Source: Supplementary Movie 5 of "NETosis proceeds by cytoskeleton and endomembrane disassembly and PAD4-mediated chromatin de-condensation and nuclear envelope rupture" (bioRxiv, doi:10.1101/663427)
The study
Neutrophils can expel their DNA as extracellular traps (NETosis). The authors film mouse and human blood neutrophils (PMN) and neutrophil-like differentiated HL-60 cells (dHL60) with markers of organelles and cytoskeleton after a stimulus, and test the role of the enzyme PAD4.

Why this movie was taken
To follow the endoplasmic reticulum (ER) in live cells. Four columns, left to right: human PMN, dHL60, mouse PMN (all 4 µM ionomycin), mouse PMN (25 µg/mL LPS). Top row DIC; bottom row spinning-disk confocal in greyscale. PMN carry ER-Tracker Red dye, dHL60 express ER-5-mEmerald; both mark the ER and nuclear envelope. Focal plane is the coverslip surface (Z = 0 µm). The stimulus is present once its label appears. Images every 2 min (PMN) or 1 min (dHL60). Each column has its own clock, set to a reference event in that cell, so times before it are negative: PMN run -8 to 58 min, dHL60 -4 to 17 min. Printed scale bar 5 µm (the legend says 10 µm).

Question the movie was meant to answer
Does the ER change after stimulation, how and when, and is it similar across cell types and stimuli?

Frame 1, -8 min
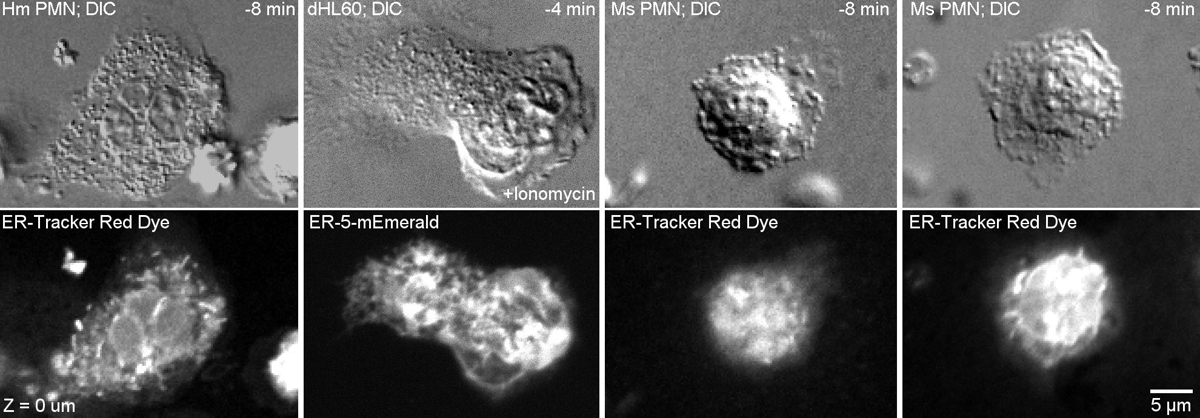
The neutrophil's ER is one continuous membrane system: tubules and sheets spread through the cytoplasm and join the outer nuclear membrane, so an ER marker also outlines the nucleus. It stores calcium and, in other cells, is shaped by curvature proteins, membrane fusion and attachment to microtubules. For NETosis, chromatin must escape the nuclear envelope, cross this cytoplasm and breach the plasma membrane. Ionomycin carries calcium across membranes, which can activate PAD4 to citrullinate histones; LPS instead signals through its receptor TLR4. The experiment asks whether both routes, in different cells, remodel the ER.

For now the ER is intact in all four cells. In the human PMN, ER-Tracker rims the rounded lobes of the nucleus, while short rods and tubule-like pieces reach into a spread, granule-filled cytoplasm. (Some rods may be another organelle taking up the dye.) The dHL60 is elongated, probably polarised for crawling, and its ER-5-mEmerald forms a mesh through both halves; only here is the stimulus already present, with no obvious ER breakdown. The mouse PMN are rounder and compact: the LPS-group cell shows distinct strands, whereas the ionomycin-group cell's ER is blurrier, perhaps because much of this thicker cell lies out of focus. The three PMN carry no stimulus label, so they serve as their own baseline.

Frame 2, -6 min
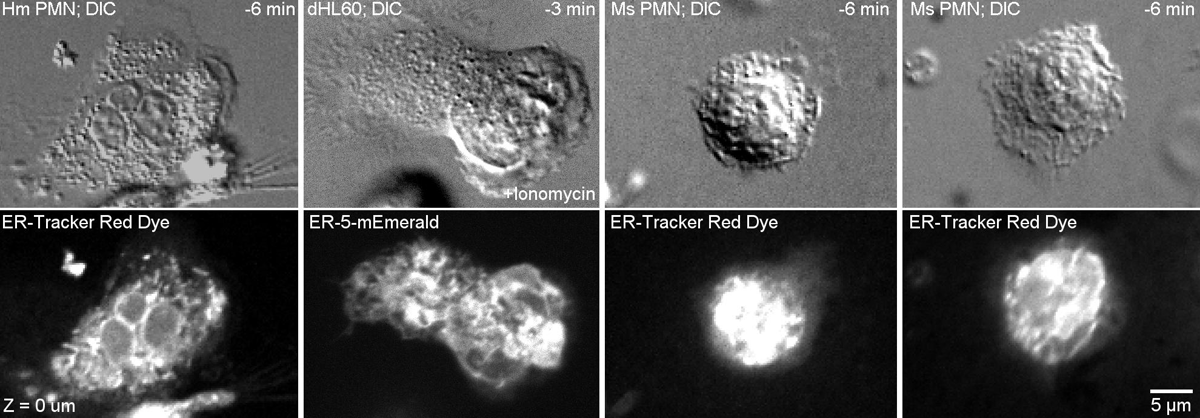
The ER is still a connected network in all four cells, so the small changes here look like normal ER movement rather than breakdown. The human PMN, still without stimulus, shows this best: ER-Tracker forms nearly complete rims around three rounded nuclear lobes, and many of the short rods now read as a joined mesh. This weakens the earlier idea that they were another organelle, although a small focus shift could also make them connect.

In the dHL60, one minute further into ionomycin, ER-5-mEmerald still links both halves and rims a nuclear region. Thin threads project from the granular end, probably ER-containing tethers left as that margin pulls in. Any calcium rise has therefore not yet visibly fragmented the ER.

The mouse PMN keep their shape. ER-Tracker is much brighter in the ionomycin-group cell, but without stimulus this probably reflects focus or dye loading, not more ER.

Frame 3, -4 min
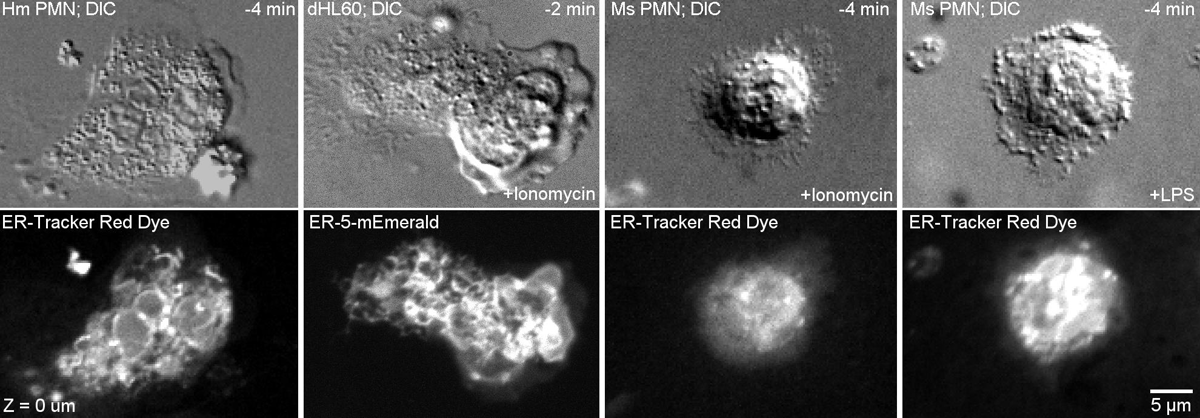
Both mouse neutrophils now have their stimulus, and the first clear change is at the cell surface rather than in the ER. The ionomycin-treated cell's body stands as a steep central dome inside a fringe of fine, beaded radial projections. Its footprint, fringe included, grows by less than a tenth, so this looks less like spreading than like a margin pulling in and starting to break into small protrusions. In other neutrophils given ionomycin, actin disassembly precedes the shedding of microvesicles (PMC7502743), which would loosen the margin in this way, but actin is not labelled here. Its ER-Tracker is far dimmer and more diffuse, with a few brighter patches. This could be early ER reorganisation, but the signal had also risen before ionomycin, so a focus shift is as likely. The LPS cell keeps nearly the same footprint with a rougher margin; its ER looks patchier, but bright strands remain.

In the dHL60, ruffled membrane extends beyond the ER at the end opposite the granular one, while ER-5-mEmerald in the granular half opens into a looser mesh of loops and threads. The network stays connected, so this is remodelling at most.

The human PMN, still unstimulated, keeps its nuclear rims and mesh, so its small rearrangements are baseline movement.

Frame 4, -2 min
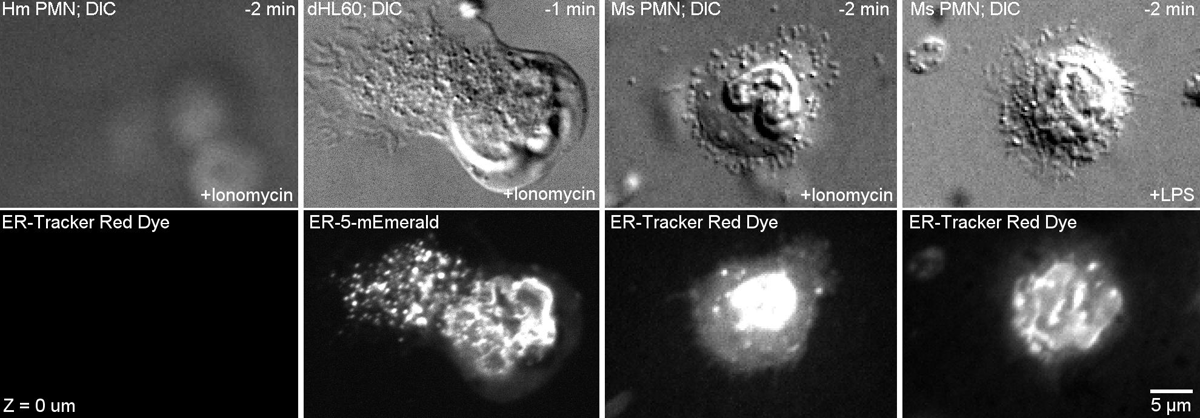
The dHL60's ER is now breaking up. Within a minute, ER-5-mEmerald in the granular half has changed from joined loops and threads to scattered, separate dots, so the tubules have probably pinched into vesicles. Ionomycin also fragments the ER of cultured neurons within minutes, although there the effect needed NMDA receptors (PMC2668765), so ionomycin's calcium load is a likely but unproven cause here. The looser mesh noted earlier may have been a prelude. Around the nucleus the ER remains joined but coarser, so breakup is uneven, while a smooth, ER-poor margin swells around that end, suggesting membrane lifting away from its cortex.

The ionomycin-treated mouse neutrophil's fringe has become separate round bodies around the cell, probably shed microvesicles. Its cytoplasm loses its rough relief and a lobed nucleus stands out, as expected if the cell is deflating or losing soluble contents, though a focus change adds to this. ER-Tracker is bright over the nucleus but diffuse around it, with a few dots, consistent with ER breakdown though not proof of it. The LPS cell now shows a similar fringe of fine projections as its centre steepens; its ER forms thicker, more separated strands, without comparable vesiculation.

The human neutrophil has just received ionomycin, but lost focus hides its ER.

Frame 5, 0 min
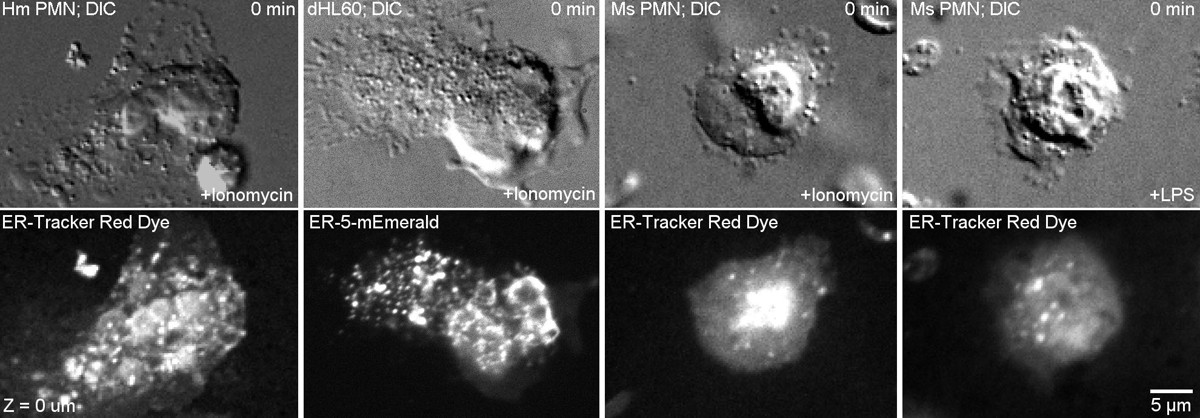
The ER has now broken up in the LPS cell too, so vesiculation does not depend on ionomycin. In one 2-min interval its thick strands gave way to a few separate dots over a diffuse haze. The thickened strands noted earlier may have been an intermediate, and TLR4 signalling probably converges on the same membrane breakup, perhaps through calcium. Some blur could be focus, but the dots are sharp.

The human neutrophil, back in focus, has pulled in from a flat sheet that keeps few granules and is scattered with small round bodies, so it has lost much of its peripheral cytoplasm, probably by shedding microvesicles and leaking contents. Its ER mesh is gone: ER-Tracker marks scattered dots and short fragments. Its nuclear lobes look filled rather than rimmed, probably because the focal plane now grazes the envelope beneath them. In a companion recording 3 µm higher, the envelope of this same cell still encloses its lobes.

In the dHL60, breakup has reached the nuclear half, where dots now cover the nucleus; a larger ring there has the size of a nuclear lobe, so it is probably nuclear envelope that holds while the ER around it vesiculates. Round bodies lie beside the granular half, and the swollen margin is thinner and folded. The ionomycin-treated mouse cell's nucleus looks more compact, with small ER dots in diffuse signal. The same group sets zero at microvesicle shedding (PMC7502743), so ER breakup falls close to shedding in these cells.

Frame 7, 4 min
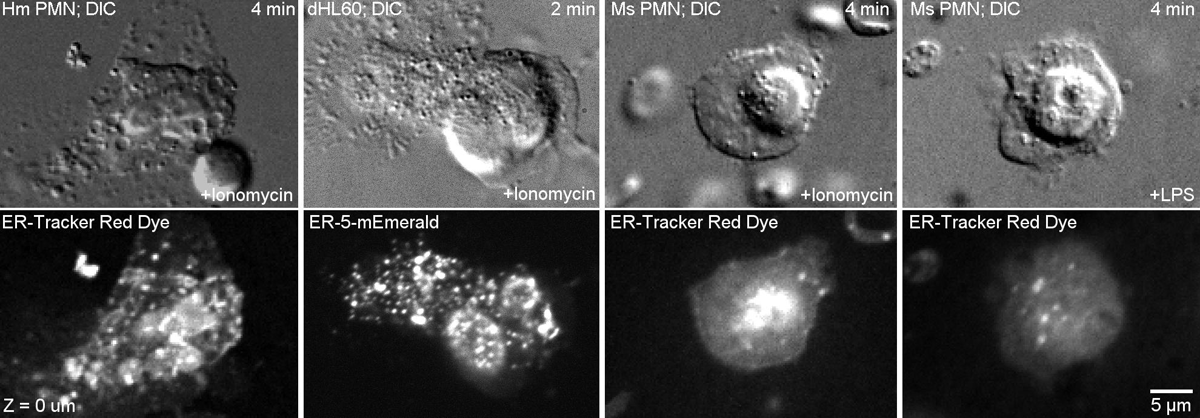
The ER stays broken up in all four cells, with no visible rejoining into a network, so vesiculation looks like a lasting change rather than a brief calcium response. It goes furthest in the dHL60: in the nuclear half, the short links marked by ER-5-mEmerald have given way to separate dots. Many of these dots now lie over an oval about 7-8 µm long and a ring about 5 µm wide, the sizes of nuclear lobes, so the nuclear envelope probably still holds its shape with vesicles gathered on it. Dots in the granular half barely move over two minutes, so these vesicles are probably held by remaining cytoskeleton or trapped in a thin cytoplasm. The ER-free margin has filled out again into a smooth arc, as expected if membrane there has little cortical support.

Both mouse cells now have smoother edges with fewer fine projections, suggesting loss of actin-based protrusions, and the LPS cell's centre is rounder, perhaps as its nucleus rounds up. Its few ER dots persist in a dimmer haze. The human neutrophil keeps scattered dots, while rounded blebs or vacuoles line its edge. None of the cells visibly releases DNA, though no DNA marker is shown.

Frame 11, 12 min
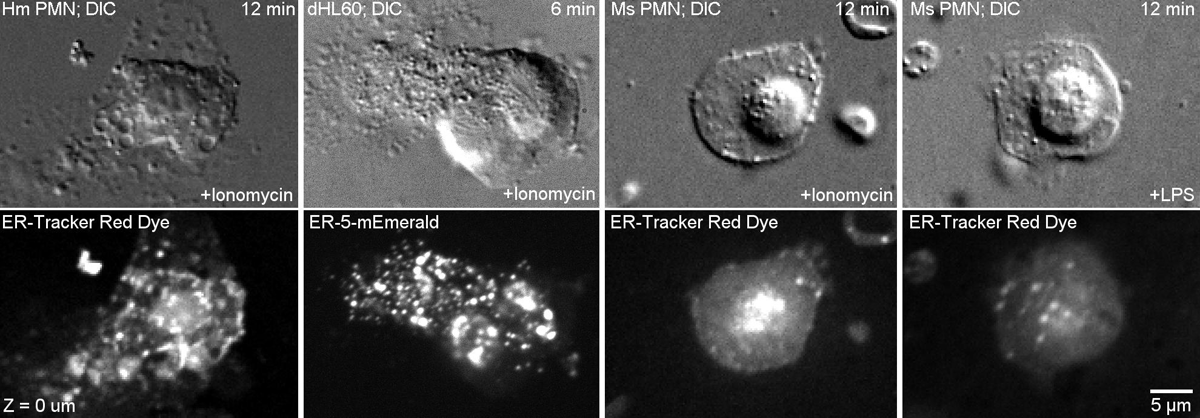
With the ER already in pieces, the slower change is now in the nucleus. The LPS cell's centre loses its ring-like relief over these eight minutes and becomes a smoother, single dome, and the ionomycin-treated mouse cell's nucleus also becomes rounder and smoother on one side. This fits lobes merging, or the hole of the ring-shaped mouse nucleus closing, as chromatin decondenses, probably with loss of lamina stiffness or PAD4 citrullination of histones, though neither is labelled. Both cells keep smooth, nearly fixed outlines, as if actin-driven protrusion has stopped.

ER vesicles persist without rebuilding a network. In the dHL60, over four minutes, the fine ER-5-mEmerald dots on the nuclear lobes give way to fewer, larger bodies along their rims, so vesicles there are probably fusing or clustering, or nuclear envelope is gathering into thicker patches, while the granular half keeps small dots. The human neutrophil's lobes blend into one broad ER-Tracker-filled area at the coverslip, but 3 µm higher a companion recording still shows envelope dividing its nucleus, so merging is not complete. Round vacuoles stand out beside it. Its brighter cell edge may be dye redistributing into other membranes. No cell visibly expels its contents.

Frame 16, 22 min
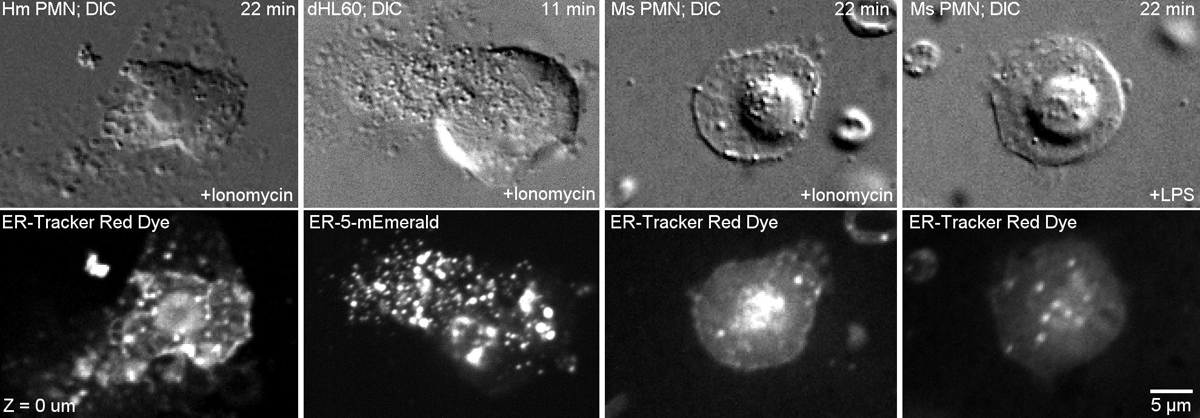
The ER is now in a stable fragmented state, while nuclear rounding continues. Over ten minutes, the LPS cell keeps its few separate ER-Tracker dots, slightly rearranged. Its central dome becomes smoother and more sharply set off from the thin cytoplasm, and its margin rounds out, probably because a weakened cortex no longer holds local shape. In the human neutrophil, the filled area resolves into one rounded body with a darker surround, supporting merging of the nuclear lobes. The companion recording with DNA labelled, 3 µm higher, agrees: by now a continuous envelope encloses a single round mass of DNA. Bright membrane still borders dark, vacuole-like spaces, so some dye probably marks vacuole or plasma membrane rather than ER.

In the dHL60, over five minutes, vesicles in the granular half mostly hold position, so they are not being transported far or rejoined. In the nuclear half, signal over the smaller lobe shrinks and loses its ring shape, while bright bodies on the larger lobe persist. The smaller lobe's envelope may be opening, collapsing or moving out of the focal plane. The ionomycin-treated mouse cell changes little. No cell has visibly ruptured.

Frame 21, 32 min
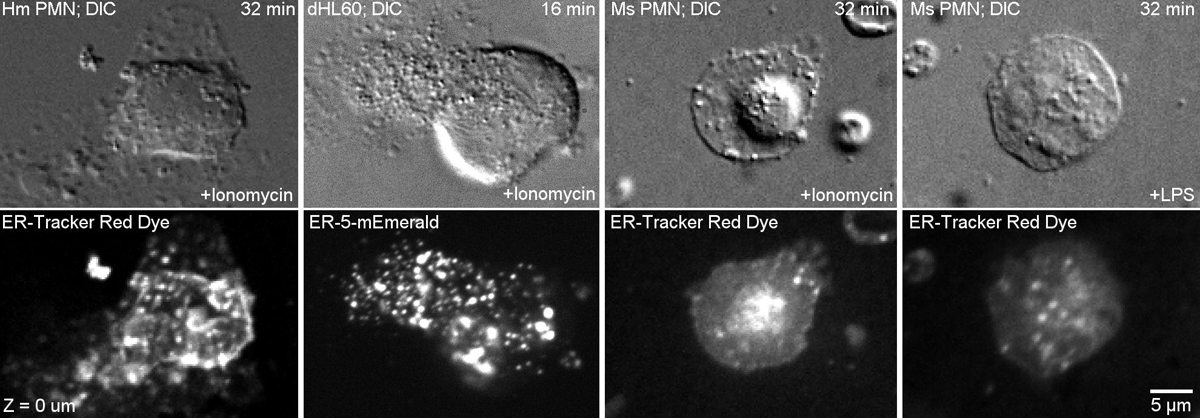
Two nuclei have now given way, well after their ER vesiculated. In the human neutrophil, the rounded body present at 24 min is gone by 26 min, and dots, loops and a curled membrane then take its place while the cell's relief flattens gradually. The companion recording of this cell, 3 µm higher, shows the cause: its envelope breaks between 24 and 26 min and labelled DNA then pushes out through the gaps. The curled pieces are therefore probably torn nuclear envelope.

The LPS cell's sharply raised dome persists until 28 min, then is gone by 30 min, leaving low, lumpy material across most of the cell. This fits nuclear envelope rupture, with decondensed chromatin spilling into the cytoplasm. DNA is not labelled here, but in another LPS-treated mouse neutrophil with labelled DNA, dome loss and DNA spreading fall in the same 2-min interval. The outline hardly changes, so the plasma membrane probably still holds the chromatin. More ER-Tracker dots appear across the cell, perhaps as vesicles are displaced into the focal plane or nuclear envelope fragments join them; no network reforms.

The ionomycin-treated mouse cell keeps its dome, so ER breakup can long precede nuclear collapse. In the dHL60, granular-half vesicles hold position, but signal over the smaller lobe disappears and bodies below the larger lobe shift outward, while the ER-free membrane bulges into a fuller arc.

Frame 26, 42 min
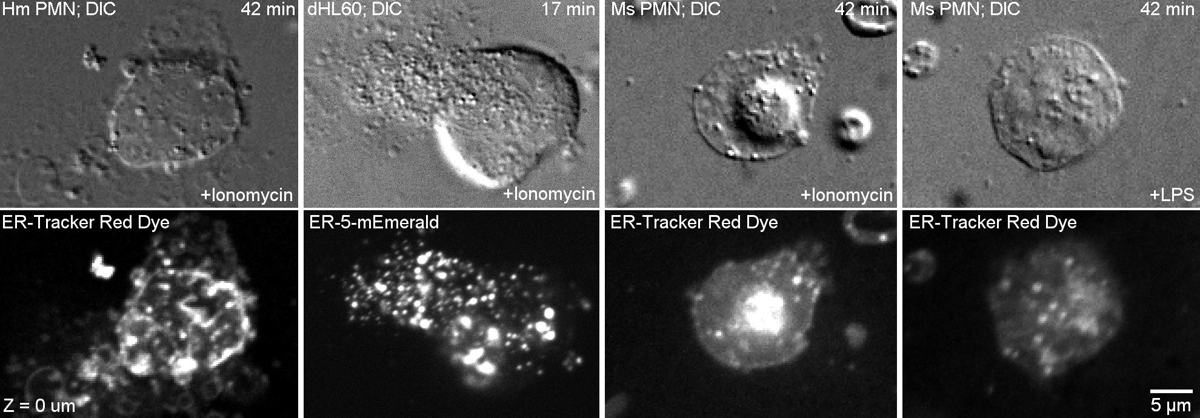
The human neutrophil is now rounding up into a smooth, closed outline, mainly between 36 and 42 min. Its interior had lost most of its remaining DIC relief by about 36 min, so flattening runs ahead of the rounding. Chromatin spreading within a weakly supported membrane probably does this: in the companion recording of the same cell, the labelled DNA grows from the torn nucleus across most of the cell interior over this interval. Leakage of soluble contents could add to the loss of relief, but no permeability marker tests it. ER-Tracker traces much of the border, probably plasma membrane or membrane collected beneath it. Inside, the curled membrane opens into longer, folded pieces, while separate dots persist; these look like rearranged sheets of old nuclear envelope rather than a rebuilt ER network.

In the ionomycin-treated mouse cell, ER-Tracker concentrates into a brighter patch over the nucleus, perhaps as membrane settles into focus or dye enters the nucleus. Its dome persists. The LPS cell stays collapsed, with scattered dots and haze shifted to one side, and its outline holds, so its chromatin still appears retained. The dHL60 record ends at 17 min; its later, unchanged image says nothing about stability.

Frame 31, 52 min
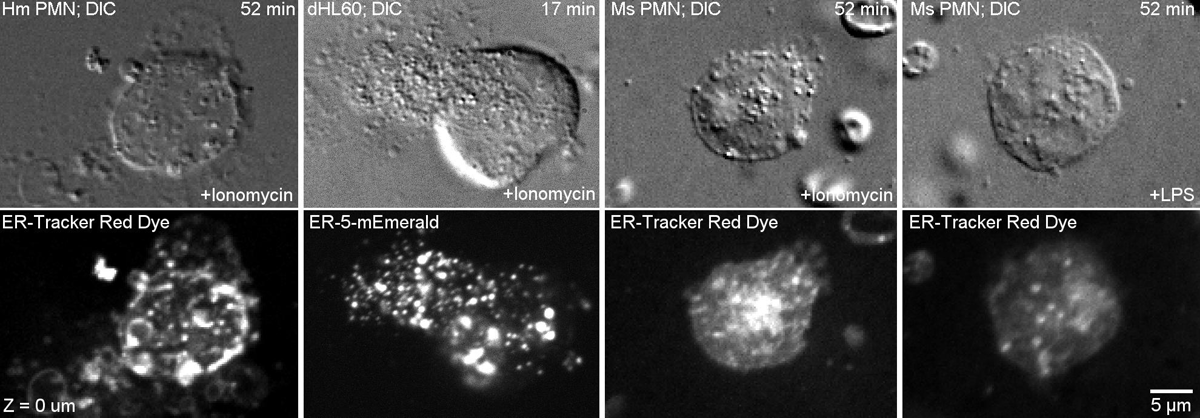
The ionomycin-treated mouse neutrophil's nucleus has now collapsed, repeating what the LPS cell did about 14 min earlier on its own clock. Its steep dome is still present at 42 min and gone by 44 min, leaving low, granular relief across the cell. This fits nuclear envelope rupture and chromatin spreading into the cytoplasm, though no DNA marker confirms it. ER-Tracker follows more slowly: between 44 and 48 min, dots appear across the formerly diffuse periphery while the central bright patch loses its sharp edge. Spreading chromatin may push ER vesicles toward the coverslip, and nuclear envelope fragments may add to them. The outline holds, so the plasma membrane probably still retains the contents.

In the human neutrophil, the folded membrane pieces shorten into dots and a clear ring, as if sheets are breaking up or closing into vesicles, which argues against ER rebuilding. The LPS cell stays collapsed and little changed.

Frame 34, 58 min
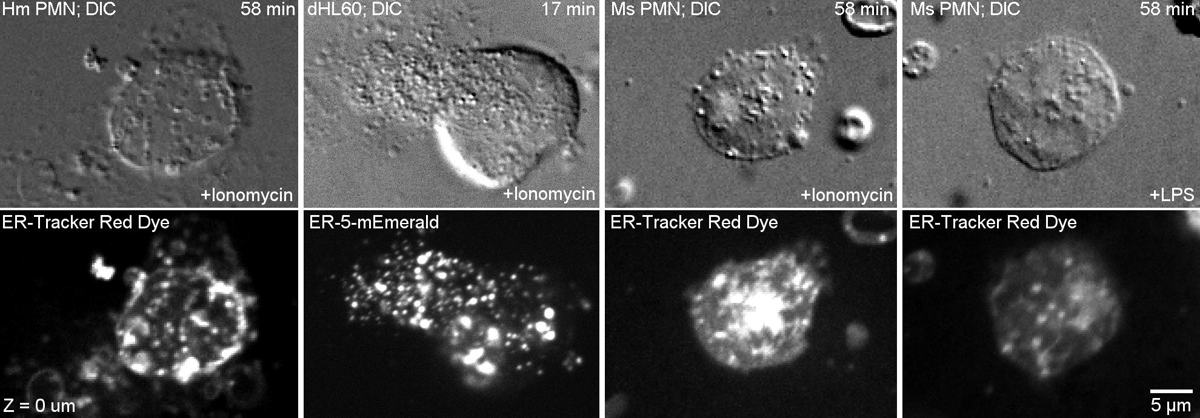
The neutrophils have reached a late state in which ER fragments persist inside a still-closed cell outline, and little changes here. In the human cell, the remaining curled membrane shortens into dots and the ring becomes less distinct, continuing the breakup of sheets, while its DIC relief fades slightly. ER-Tracker in the ionomycin-treated mouse cell brightens, dims and brightens again between successive images, so this is probably focus or illumination, not new ER; its dots keep roughly the same pattern. The LPS cell's dots shift only slightly.

Over the whole record, ER vesiculation appears in all four cells under both stimuli, without visible network recovery, and least clearly in the ionomycin-treated mouse cell. It precedes nuclear opening by about 25 min in the human cell, 30 min in the LPS cell and 44 min in the ionomycin-treated mouse cell; the dHL60 record stops too early to be sure. This order is compatible with ER breakup clearing a path for chromatin, but does not prove cause. No plasma membrane rupture or DNA release is visible, so completed NETosis is not shown here.

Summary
The neutrophil ER is a continuous membrane network joined to the nuclear envelope, and its breakup is an early step here, well before the nucleus opens. Each time is on that cell's own clock, whose zero the same group sets at microvesicle shedding (PMC7502743). At first all four cells had connected ER. In the dHL60, tubules became separate dots in the granular half by -1 min and around the nucleus over the next few minutes, while nuclear-lobe-shaped outlines remained. The LPS cell's strands became dots between -2 and 0 min. The human cell had lost its mesh by 0 min, and the ionomycin-treated mouse cell's ER was diffuse with a few dots by -2 min. Around then cell margins frayed into fine projections and small round bodies, and cytoplasm lost relief. No ER network returned.

Over the following tens of minutes, mouse nuclei rounded into smooth domes, then collapsed abruptly, at 28-30 min with LPS and 42-44 min with ionomycin, probably through nuclear envelope rupture. The human lobes merged into one body that vanished between 24 and 26 min; a companion recording of that cell shows its envelope tearing then and DNA spreading afterwards. Cell outlines stayed closed, and no DNA release was visible.

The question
The movie partly answers it. After stimulation the ER changes from a network to separate vesicles and does not visibly recover. Compare the dHL60 at -4, -1 and 6 min and the LPS cell at -2 and 12 min, the clearest cases. The human cell agrees (-8 versus 12 min), but lost focus at -2 min hides the transition. The ionomycin-treated mouse cell is weakest, because focus or dye changes could explain its diffuse signal, and its dots become obvious only late (after 44 min). The outcome is similar across cells and stimuli, and ER breakup falls within about 2 min of microvesicle shedding in the cells where it can be timed. One cell per condition and no unstimulated control over the full hour limit this, and the clocks do not give the delay from stimulus.

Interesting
The dHL60's ER broke up first in the granular half and about a minute later around the nucleus. A local calcium rise, or thinner, more fragile tubules there, could explain this; in stimulated neurons, ER fission sometimes also spreads from distal to proximal (PMC2668765). I am confident of the order in this cell, but not of its generality. Imaging calcium and ER together in many cells would test it.

Both mouse nuclei lost their domes within one 2-min interval, after long rounding, while the cell outline held. This suggests a sudden envelope rupture under chromatin pressure. In another LPS-treated mouse cell with labelled DNA, dome loss and DNA spreading coincide, so I am fairly sure of the rupture but not of what drives it. The human envelope also failed within 2 min, yet its chromatin then spread over more than 10 min. Lamin and plasma membrane permeability markers would help, with PAD4-deficient cells.

The LPS cell's ER vesiculated within about 4 min of its first labelled frame, which is fast for a response needing new gene expression. Rapid calcium signalling is possible, as is priming by handling or dye and light stress. Choice of cell matters too: with ionomycin, the delay to shedding ranges from 0 to 211 min (PMC7502743), so an early responder is not typical. My confidence is low with one cell. Mock addition, TLR4 blockade and calcium chelation would separate these.

